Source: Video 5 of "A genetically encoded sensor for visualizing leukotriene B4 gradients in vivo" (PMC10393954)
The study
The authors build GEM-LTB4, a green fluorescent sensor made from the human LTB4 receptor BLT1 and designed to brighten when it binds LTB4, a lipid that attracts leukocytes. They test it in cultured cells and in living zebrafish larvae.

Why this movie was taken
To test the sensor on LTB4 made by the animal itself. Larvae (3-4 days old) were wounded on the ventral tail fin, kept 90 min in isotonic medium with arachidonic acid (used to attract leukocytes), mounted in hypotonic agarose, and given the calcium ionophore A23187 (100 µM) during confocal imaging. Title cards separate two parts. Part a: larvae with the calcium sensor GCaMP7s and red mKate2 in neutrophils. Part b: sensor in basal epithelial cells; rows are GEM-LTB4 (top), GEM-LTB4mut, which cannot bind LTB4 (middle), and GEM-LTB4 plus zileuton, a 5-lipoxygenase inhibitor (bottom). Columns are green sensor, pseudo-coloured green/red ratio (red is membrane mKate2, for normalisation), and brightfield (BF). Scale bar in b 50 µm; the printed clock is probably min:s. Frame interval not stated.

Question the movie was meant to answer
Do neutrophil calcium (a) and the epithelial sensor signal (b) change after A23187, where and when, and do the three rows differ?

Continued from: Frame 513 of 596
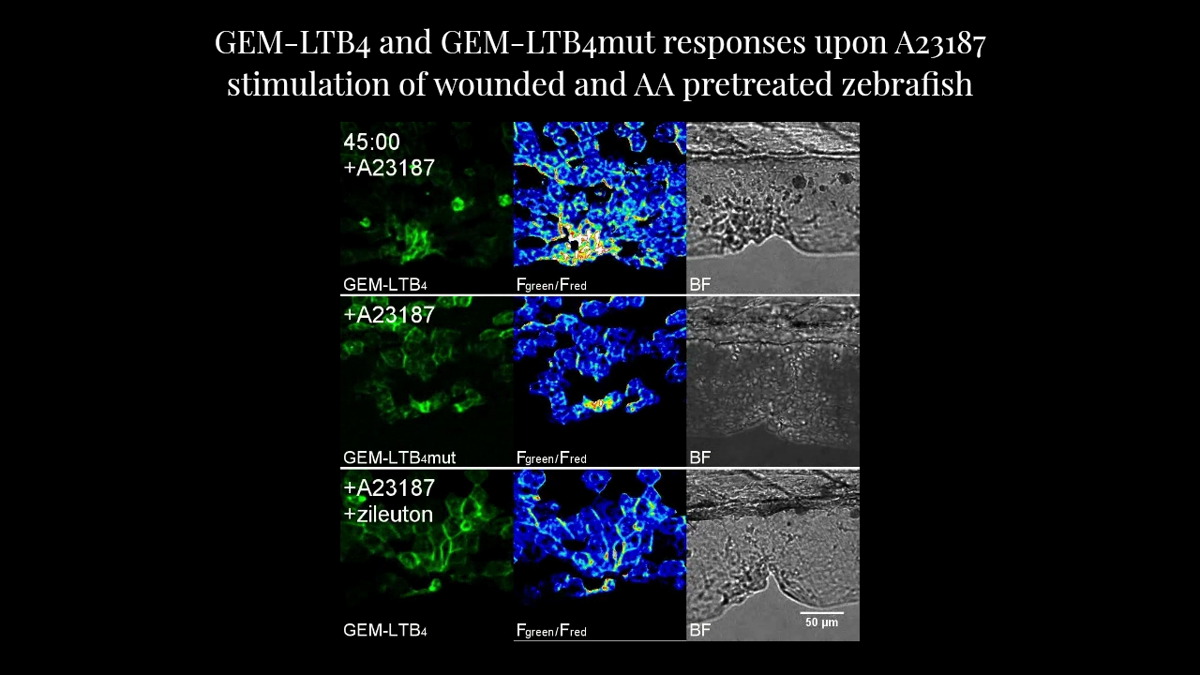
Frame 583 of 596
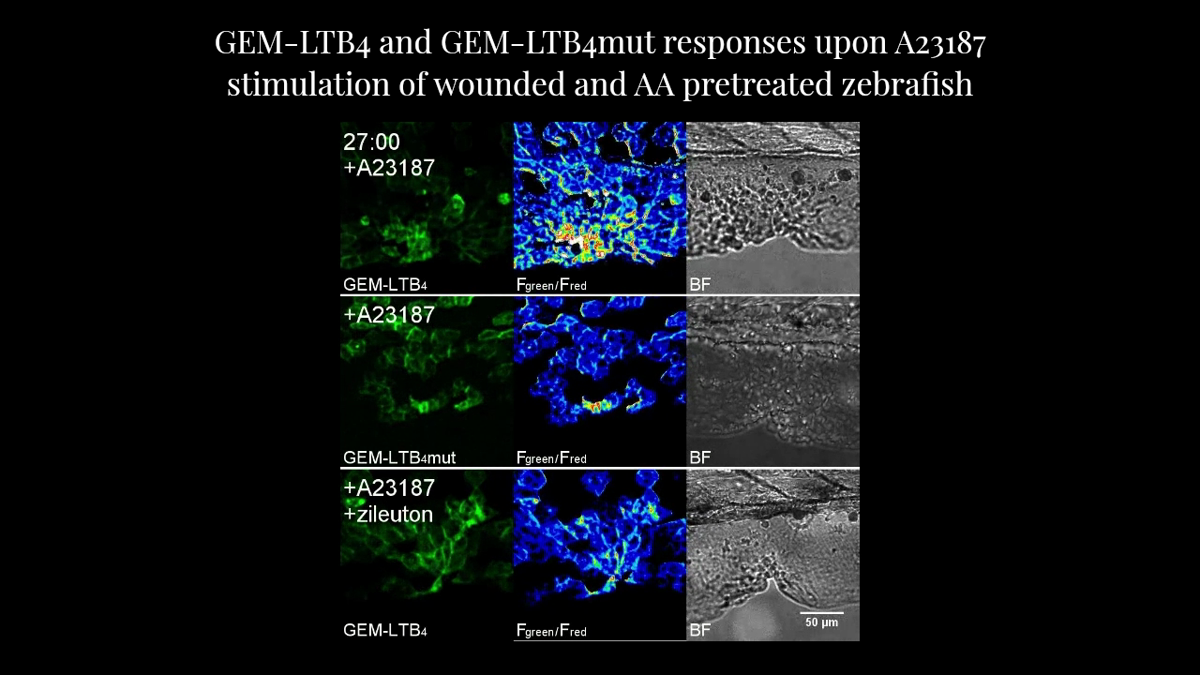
The epithelium next to the wound keeps reporting LTB4 for a further 42 min (the clock has passed the hour), after a peak that is soon reached. The GEM-LTB4 hot patch is greatest at about 48:00-49:30 and then declines slowly. Epithelium within about 50 µm rose along with that peak and has since kept a roughly steady ratio, while more distant epithelium drifts lower. The lipid therefore reached its working range within minutes and did not keep spreading. A wider ratio signal at 25:30-27:00 appears over the whole row in one step, distant cells included, so it probably reflects focus or display threshold.

GEM-LTB4 lets go of LTB4 readily: in cultured cells its signal falls most of the way within about a minute or two of a BLT1 blocker (Supplementary Video 1). The long signal thus probably means that LTB4 is still present, through continued production or slow clearance. The slow decline could be fading synthesis, or partly bleaching or sensor internalisation.

In the mutant, the small hot patch persists and weakens. With zileuton, the marginal cells rejoin the sheet and borders draw together at the notch, yet apart from small spots where cells crowd, the ratio keeps drifting down, so no LTB4 response is evident.

In the GEM-LTB4 larva, coarse rounded profiles come to cover more of the fin, and folds appear along the margin. Part a's fin margin roughened in a similar way away from the marked neutrophils, so the epidermis probably contributes.

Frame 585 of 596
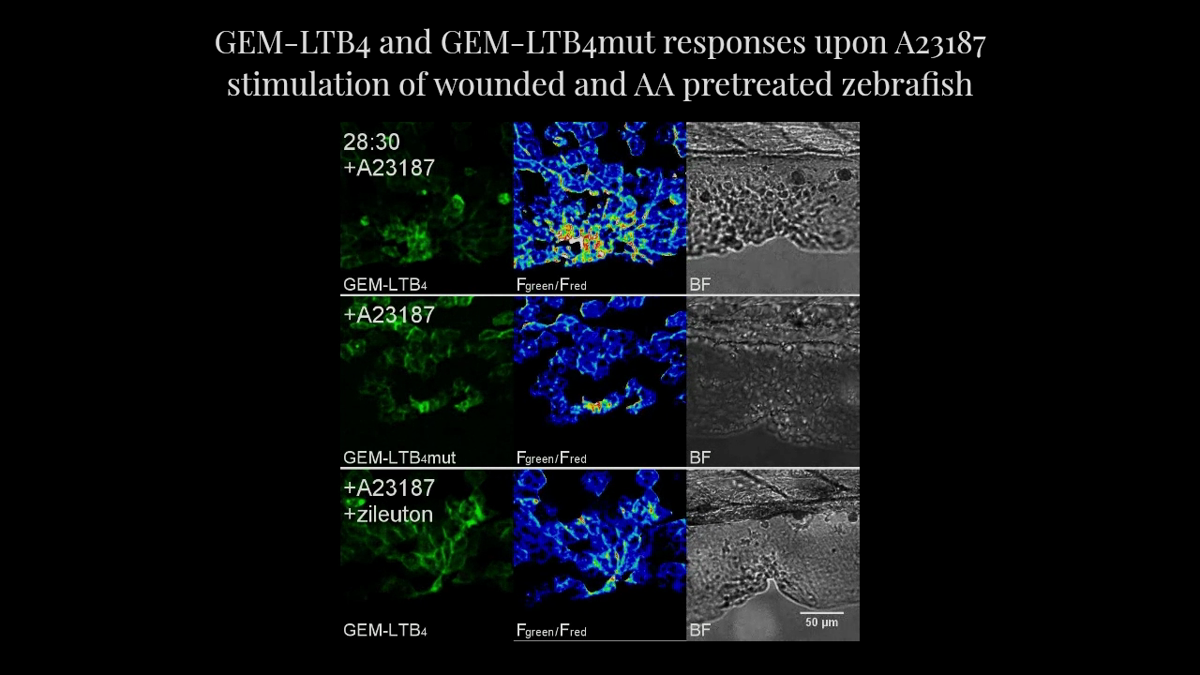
The epithelium beside the wound still reports LTB4 at 28:30 past the hour, about 45 min after its steep rise, and nothing clearly changes over this last 1.5 min. The GEM-LTB4 hot patch keeps its place and nearly its intensity next to the granular cells, the mutant's small patch stays put, and the zileuton larva keeps only border signal no higher than it began with. The slight dimming of the whole picture is the clip fading out.

In the GEM-LTB4 larva, some faint ratio signal toward the fin base drops out in this single step, returning the distant epithelium to its level at 24:00 while the peak stays put. Sensor-bearing cells would hardly come and go that fast, so this is probably weak signal crossing the display threshold or a small focus shift, and it confirms that the brief widening was not LTB4 spreading.

Overall, the rows support local LTB4 production that needs 5-lipoxygenase and is sensed by BLT1-type binding. Neutrophils remain the likely source, but part b neither marks nor removes them, and each condition is one larva.

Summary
Wound-recruited neutrophils should make LTB4 when calcium activates cytosolic phospholipase A2 and 5-lipoxygenase; neighbouring basal epithelium carrying GEM-LTB4 then reports the released lipid. In part a, mKate2-marked neutrophils crawled with mostly low calcium until about 15:00, although A23187 was labelled from 03:00; the wound cluster had brief rises of its own at 01:30 and 06:00-07:30. GCaMP7s had jumped at the wound by 19:30 and was mostly high at the fin base by 31:30. The neutrophils rounded and nearly stopped by 49:30, then stayed calcium-loaded to 28:30 past the hour while their edges still moved. From about 31:30 the epidermis of the fin margin also roughened and folded.

In part b, most epithelium began with a low ratio, with small hot patches at the notch in every row. GEM-LTB4 turned up there by 42:00, climbed steeply, peaked at about 48:00-49:30 and declined slowly but remained high at 28:30 past the hour. The mutant's patch weakened and widened only slightly. With zileuton the ratio drifted down despite cells moving at the notch. This fits local, 5-lipoxygenase-dependent LTB4 production, probably by neutrophils.

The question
Partly answered. Neutrophil calcium clearly rises after A23187, at the wound first and then toward the fin base, and stays high (frames 149-289, especially 223). The link to the drug rests on timing, without a vehicle control, and hypotonic mounting is a second stimulus. The epithelial GEM-LTB4 ratio rises most beside the notch, from about 42:00 to 49:30, whereas neither the mutant nor zileuton shows an overall rise (frames 437-585, especially 513). The rows therefore differ as expected for LTB4 sensing. Single larvae, unequal starting patches, saturated displays and tissue contraction at the notch limit the comparison. Neutrophils as the source remain likely but untested, since part b neither marks nor removes them.

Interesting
Neutrophil calcium rises from wound to fin base, minutes apart. The same order after A23187, followed by arrest and 5-lipoxygenase translocation, is known from other zebrafish wounds [PMC7372224], so the order is fairly certain. The ionophore may enter through the wound, as LTB4 added outside seems to do in an amputated but not an intact fin (Supplementary Video 3), or clustered neutrophils may be more sensitive. Injecting A23187 away from the wound, or imaging GCaMP in epithelium and neutrophils together, would separate these.

Calcium-loaded neutrophils stop travelling but still form lobes and short projections. Sustained calcium may prevent one lasting front while sparing local actin activity. The behaviour is clear, the mechanism a guess. Imaging actin and myosin reporters, with a viability dye and ionophore washout, would test it.

The fin margin roughens in part a, and coarse rounded profiles come to cover more of the GEM-LTB4 larva but much less of the zileuton larva. Part a shows the roughening beyond the marked neutrophils, so epidermal contraction or swelling is likely; leukocyte gathering driven by LTB4 could add to it. The change is clear, its cells and any dependence on LTB4 uncertain. Marking neutrophils, macrophages and epithelium in replicate larvae, with and without zileuton, a BLT1 antagonist or isotonic mounting, would test both.

